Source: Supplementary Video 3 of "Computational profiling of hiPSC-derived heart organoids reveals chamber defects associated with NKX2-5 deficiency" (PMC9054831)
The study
The authors differentiate human stem cells into three-dimensional heart organoids with two protocols, one without retinoic acid (RA-, aimed at ventricular lineage) and one with it (RA+, aimed at atrial lineage). They compare wild-type WTC organoids with organoids carrying changes in NKX2-5, a cardiac transcription factor gene.

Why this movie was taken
It is part of the functional description of the mutant organoids. It shows RA- organoids of PM28, a clone of the WTC line edited by CRISPR/Cas9 to carry NKX2-5 c.673C>A, a variant associated with Ebstein's anomaly. The supplement gives day 15 of differentiation; the main text cites the video when discussing day 30, so the age is not certain. Single panel, greyscale transmitted light, no fluorescent marker; the organoids are the dark bodies. The Methods give 50 ms between frames for such recordings (500 frames, about 25 s if that applies here). No clock or scale bar is visible in the supplied frames.

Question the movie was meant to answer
Do these organoids show any movement of their own, and if so, where, how often and how regularly?

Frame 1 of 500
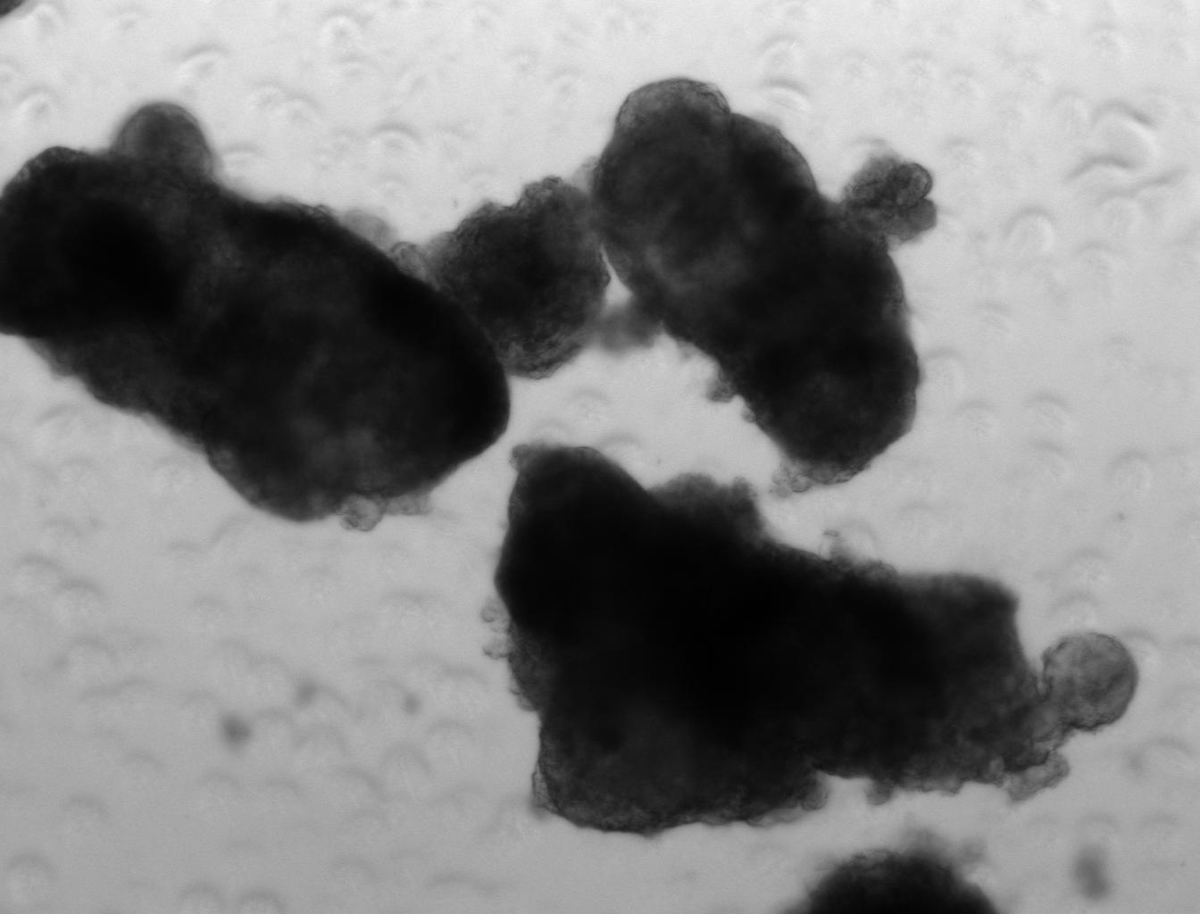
These are pieces of heart-like tissue grown from human stem cells along the ventricular (RA-) route. In such organoids, cardiomyocytes usually sit alongside non-muscle cells. A pacemaking cardiomyocyte depolarises spontaneously, gap junctions pass the action potential to its neighbours, calcium enters and triggers further release from the sarcoplasmic reticulum, and the sarcomeres shorten. If enough coupled cells fire together, the whole wall twitches and then relaxes as calcium is pumped away. NKX2-5 helps control genes for cardiomyocyte identity, conduction and contraction, so the variant carried by PM28 could change whether, where or how steadily the tissue beats. The recording tests that mechanically, through movement of the tissue itself.

The organoids have grown into dense, multilobed bodies, several of them probably fused aggregates, too thick for light to reveal their interior. Thin-walled, translucent vesicles bulge from some margins, including the upper edge of the left organoid and the far end of the lower one; these are probably fluid-filled cysts with little muscle. A smaller body bridges the two upper organoids, so motion in one could drag or, if their cells are coupled, excite another. One frame cannot distinguish rest from contraction, so it serves as the reference shape; edges and attached vesicles should reveal any beat.

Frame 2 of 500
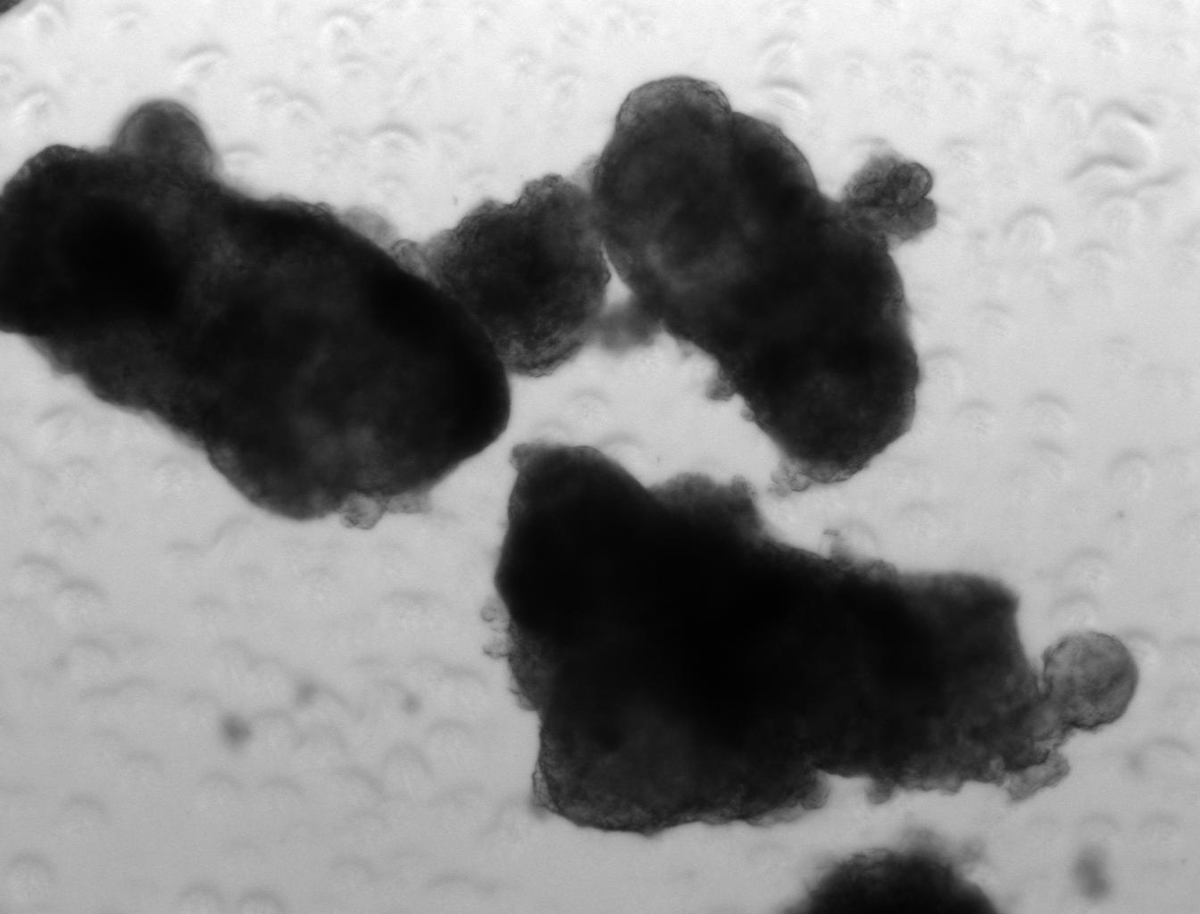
The lower organoid appears to start a beat in this step. The rounded lobe on its upper margin, beside the pointed end, begins to slide inward toward that end, while the opposite end and its vesicle have not yet been pulled in. Local movement of one margin against the rest of the same body is what shortening muscle should produce: a group of cardiomyocytes near the pointed end has probably just fired and its sarcomeres are engaging. Two frames catch only the onset, so recovery has still to be seen before calling it a twitch.

The left organoid, bridging body and top of the right organoid also shift together, outward on the left vesicle's side, with the dish floor still. That shared movement is different: neighbouring bodies travel the same way and keep their outlines, as in passive rocking in the medium. The picture also brightens as a whole, so the first frame may have been taken separately, and this step may be longer than 50 ms. The shared shift therefore should not be read as a speed.

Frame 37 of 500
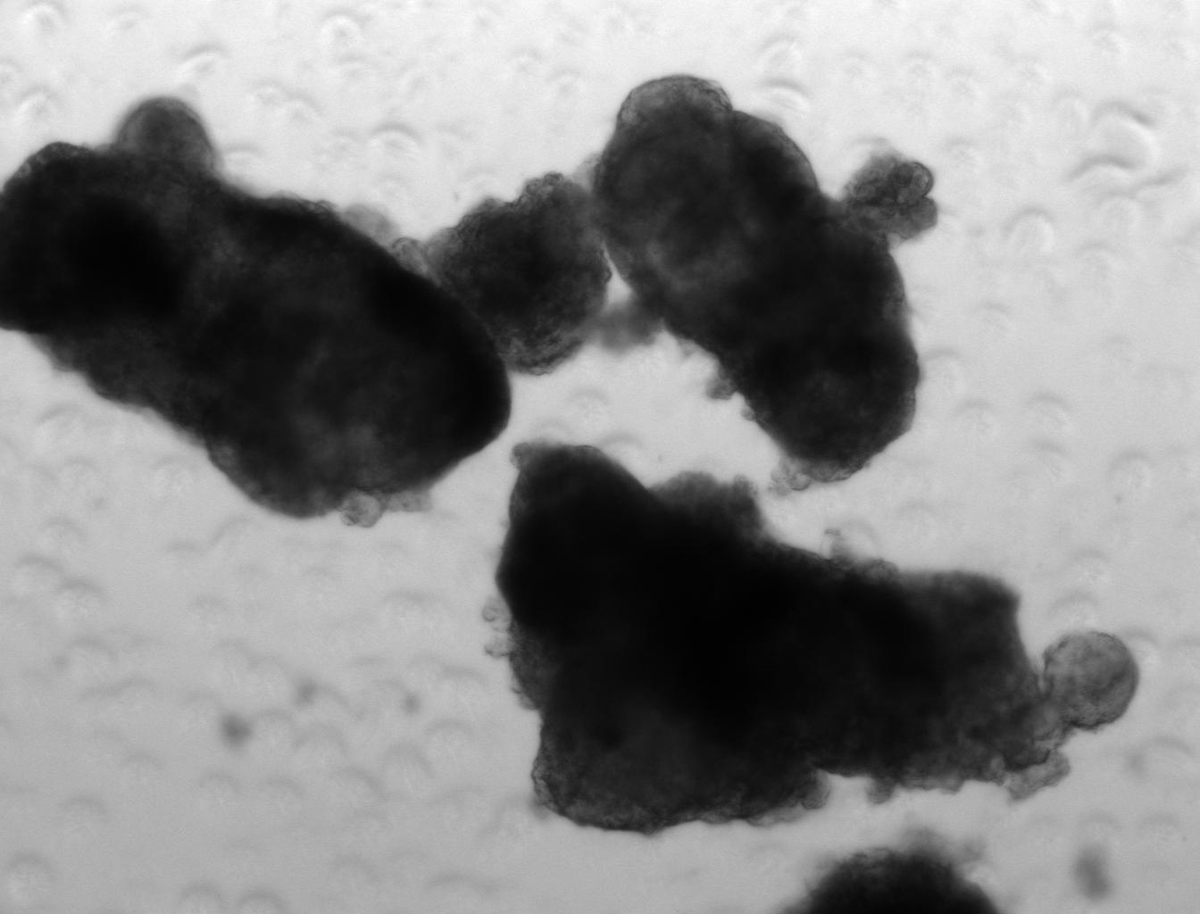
The lower organoid completes a full beat within this interval, about 1.75 s if frames are 50 ms apart. The lobe on its upper margin stays drawn in over frames 3 to 8 and then lets go. About a quarter of a second behind it, the end that carries the vesicle is pulled inward and the vesicle is tugged down by about 3% of its own diameter, peaking near frame 10 and back at rest by about frame 20. Pull, hold and return within roughly half a second is the time course expected when calcium makes sarcomeres shorten and its removal lets them relax. The sequence suggests that excitation starts toward the pointed end and reaches the vesicle end later, although slack tissue being pulled taut could add to the delay.

The left organoid makes a much smaller movement near frame 29: it rocks briefly outward on its vesicle side and returns within about half a second. This is probably a beat of muscle in that organoid, too weak or too deep to dent the wall. It comes after the lower organoid has relaxed, so the two are not firing together. Slow outward drift of the upper bodies continues beneath these events and looks passive. By frame 37 all the bodies are between beats, which is why they look still.

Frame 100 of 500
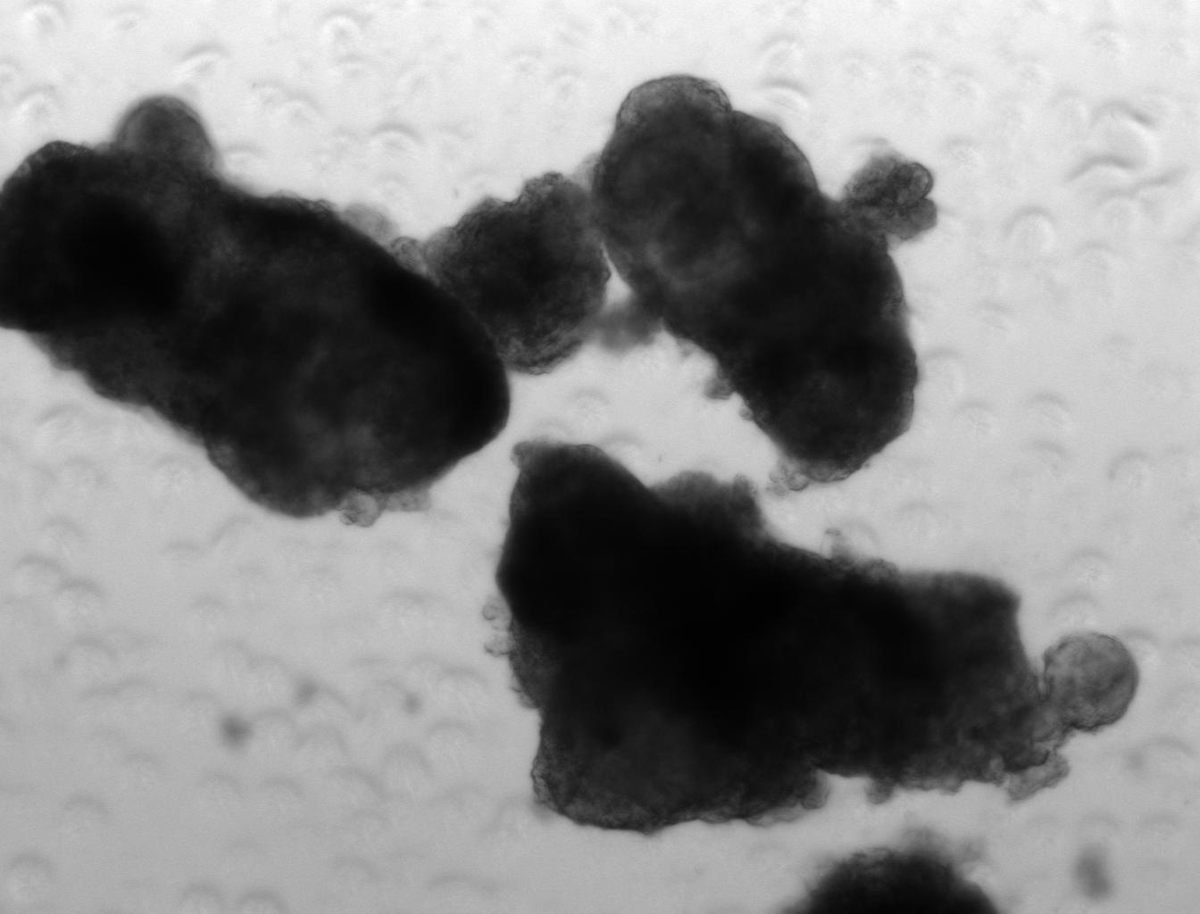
The lower organoid beats a second time in this stretch, about 3 s if frames are 50 ms apart. Its pointed end stirs near frame 75 and the upper lobe is most drawn in near frame 81. The far end then contracts, pulling its wall inward and tugging the vesicle down by about 4% of its diameter at frame 91. That is close to 4 s after the same peak of the first beat. The order is again pointed end first, vesicle end about half a second later, so this is an organised contraction that travels, not a random jerk. The vesicle keeps its size and is carried by the wall, as expected for a cyst with little muscle of its own.

The right organoid moves by itself just afterwards. Its lower part swings briefly toward the left organoid and its upper bud swings the other way, peaking near frame 98 and recovering within about half a second. This is probably its own weak beat, since the left organoid makes no comparable movement then, though a tug from a contact hidden beneath it cannot be ruled out. At frame 100 the right organoid is just coming back and the lower one has essentially relaxed, so the still frame gives little hint of either event.

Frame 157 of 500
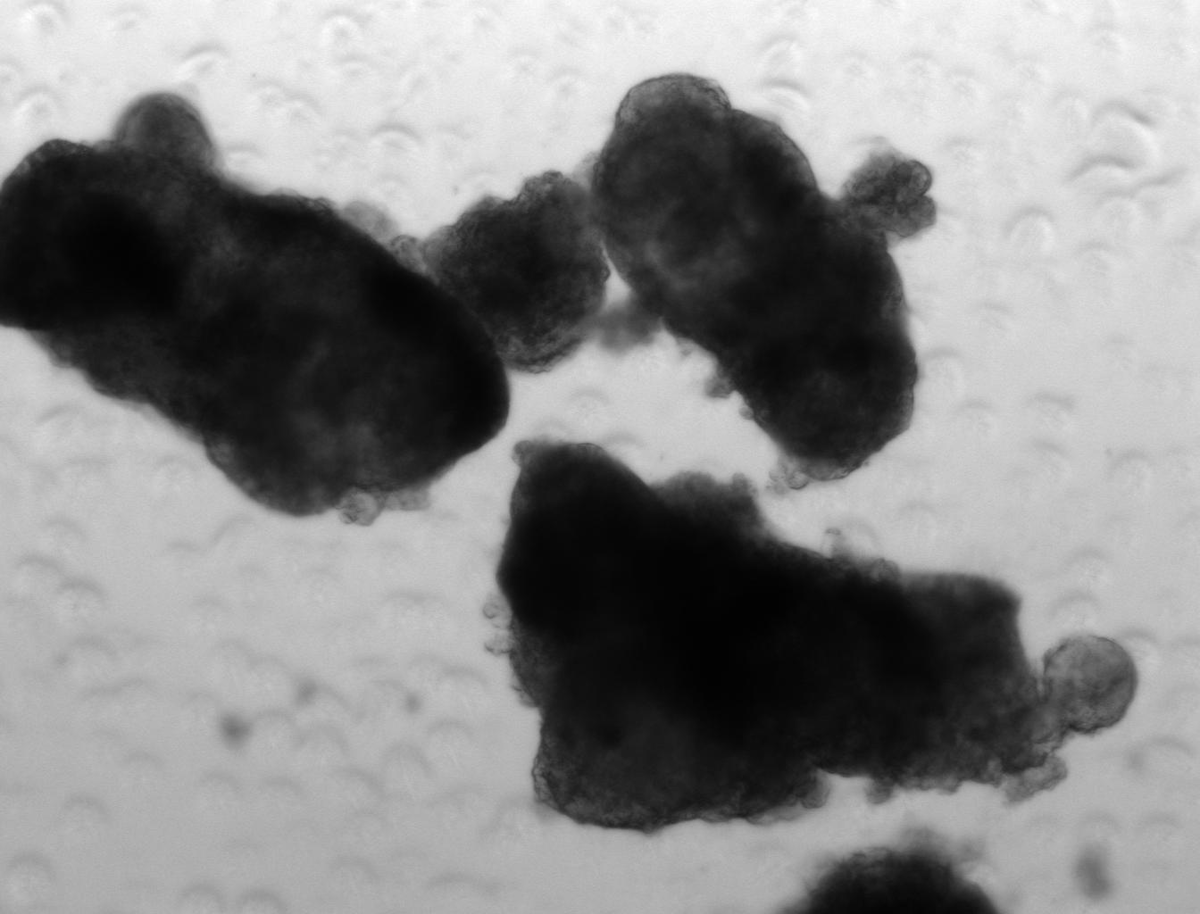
Several PM28 organoids beat in this interval, about 2.9 s at 50 ms per frame, each at its own moment. The organoid only partly in view below the others twitches first: its visible edge jerks sideways near frame 119 and returns in about half a second. The lower organoid begins its third beat near frame 148, again from the pointed end, with its upper lobe fully drawn in by about frame 155. The left organoid rocks outward on its vesicle side at the same time, roughly 6.3 s after its previous movement.

Frame 157 therefore catches tissue in mid-contraction. The lower organoid's vesicle sits lower because the wall beside it has begun to pull, not because the body is settling. The left organoid's outward position is likewise partly a beat added to slow drift. The two overlap here but did not at the left organoid's previous beat, so this looks like coincidence between separate pacemakers, not one signal passing between them. Why the left organoid moves so little is open: it may contain little working muscle, or its strongest muscle may lie outside the view.

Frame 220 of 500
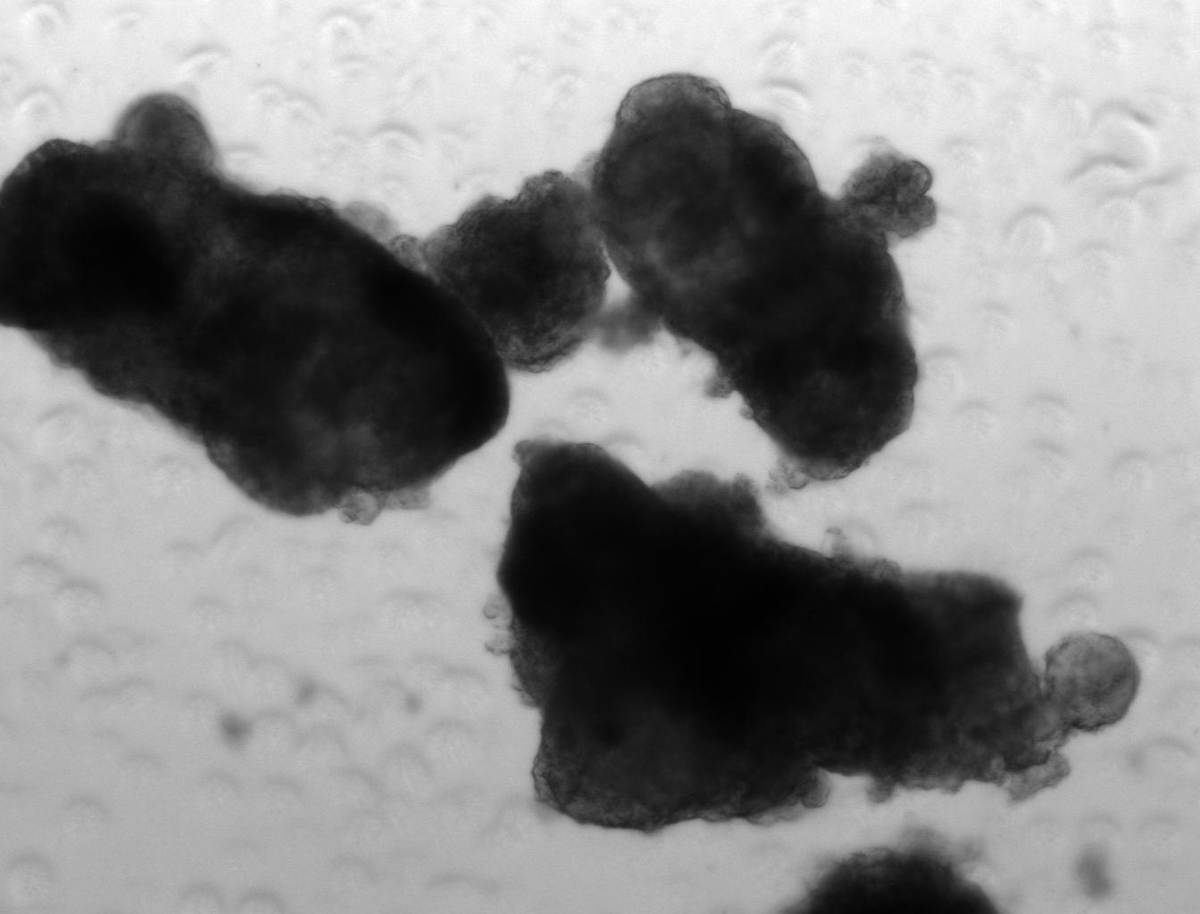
The lower organoid finishes its third beat and then rests, over about 3 s at 50 ms per frame. Its vesicle end is most contracted near frames 160 to 161, about 3.5 s after the second beat's peak, and the wall and vesicle swing back by about frame 172. The return explains why the vesicle stands higher and further out at frame 220 than at the start of the interval: the muscle has relaxed as calcium was cleared, so the change of position is a beat ending, not a drift reversing.

For the next two seconds or so no organoid beats. This pause, between contractions of about half a second, shows that the tissue spends most of its time relaxed. At the very end, around frames 219 to 221, the pointed end of the lower organoid gives the small early movement that preceded the earlier beats, so a new one is probably starting there. With three beats behind it, the organoid is contracting steadily, at roughly one beat every 3.5 to 4 s. The left organoid's slow outward drift continues without a beat.

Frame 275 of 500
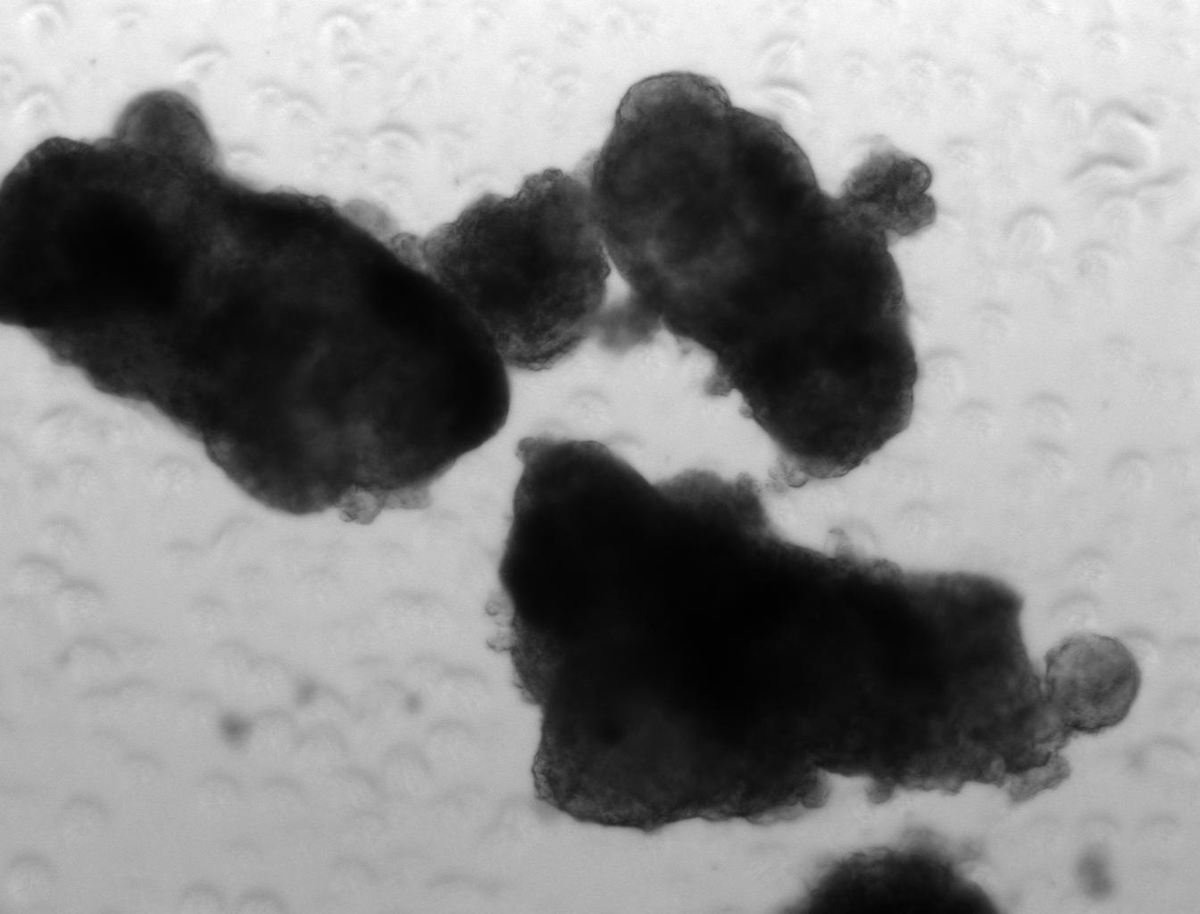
The lower organoid beats for a fourth time in this stretch, about 2.75 s at 50 ms per frame. Its upper lobe is most drawn in near frame 227 and the vesicle end follows, peaking near frames 236 to 238, with the vesicle tugged by about 4% of its diameter before the wall relaxes. The interval from the previous beat, about 3.8 s, matches the earlier ones closely, so one pacemaking site near the pointed end probably drives this body each time.

The other organoids keep different time. The one partly in view twitches again near frame 253, about 6.7 s after its last, and the left organoid rocks again near frame 275, about 6 s after its last. Frame 275 catches the left organoid at the peak of that movement. Both its margins are carried outward on the vesicle side, so the movement is mostly a tilt of the whole body, as would happen if a patch of muscle pulled against its neighbours or the dish. Its return is still to come. The top of the right organoid is nudged at the same time, probably through the bridging body, which shows a mechanical link.

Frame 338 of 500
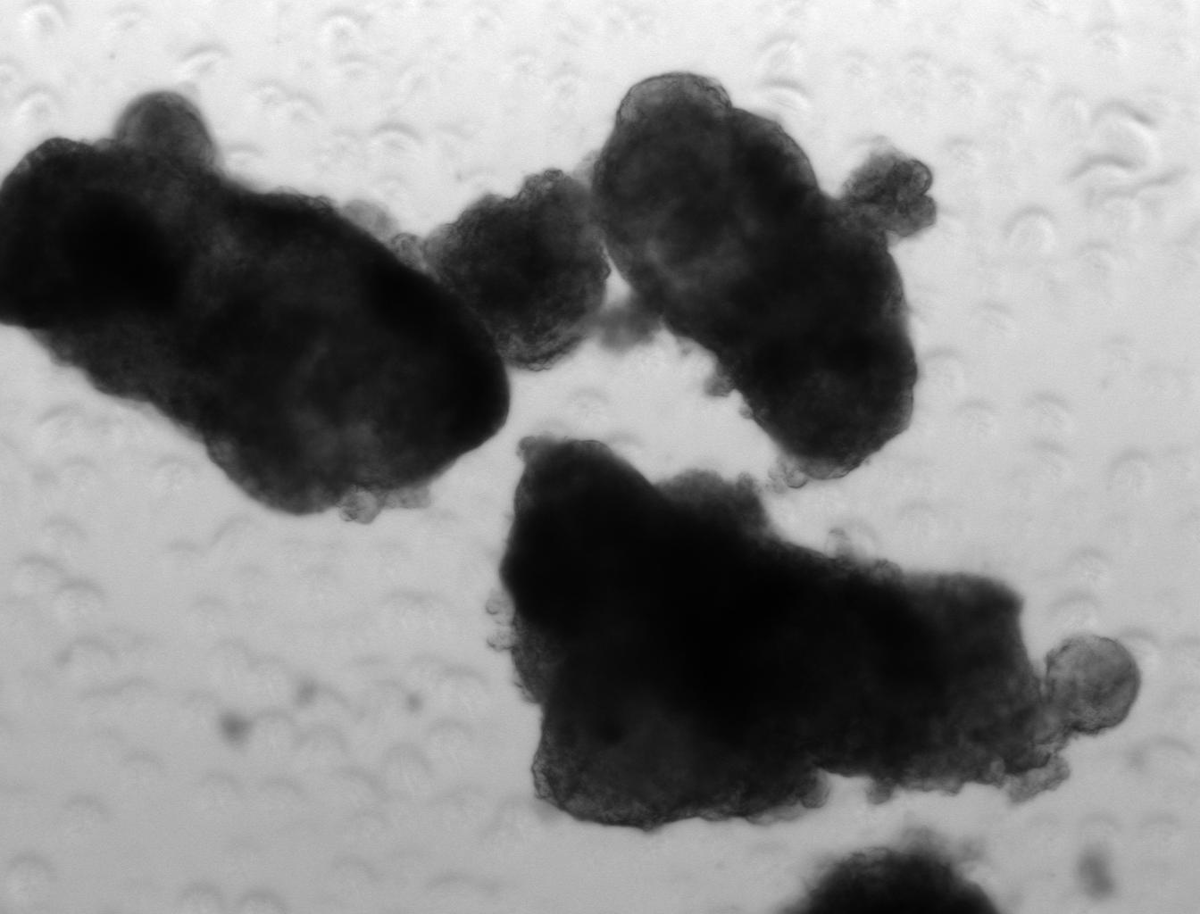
The PM28 organoids are active through this interval, about 3.2 s at 50 ms per frame, even though its end looks like its beginning. The left organoid relaxes from its beat by about frame 280. The right organoid is jostled near frame 284 and then makes its own brief swing near frame 295, nearly 10 s after its first.

The lower organoid begins its fifth beat at almost the same moment. Its pointed end stirs near frame 294, the upper lobe is fully drawn in by about frame 301, and the lower corner on that side dimples inward too. The far wall then pulls in and the vesicle swings down on its neck by 4 to 5% of its diameter, peaking near frame 308. The peak comes about 3.6 s after the fourth. Both ends therefore move toward the middle of the body, a true shortening that drift could not give. The end vesicle recovers more slowly this time, still creeping back after frame 320, perhaps because relaxation is slower or because the body settles into a slightly new position. By frame 338 the tissue is at rest again between beats, so the stillness there is diastole.

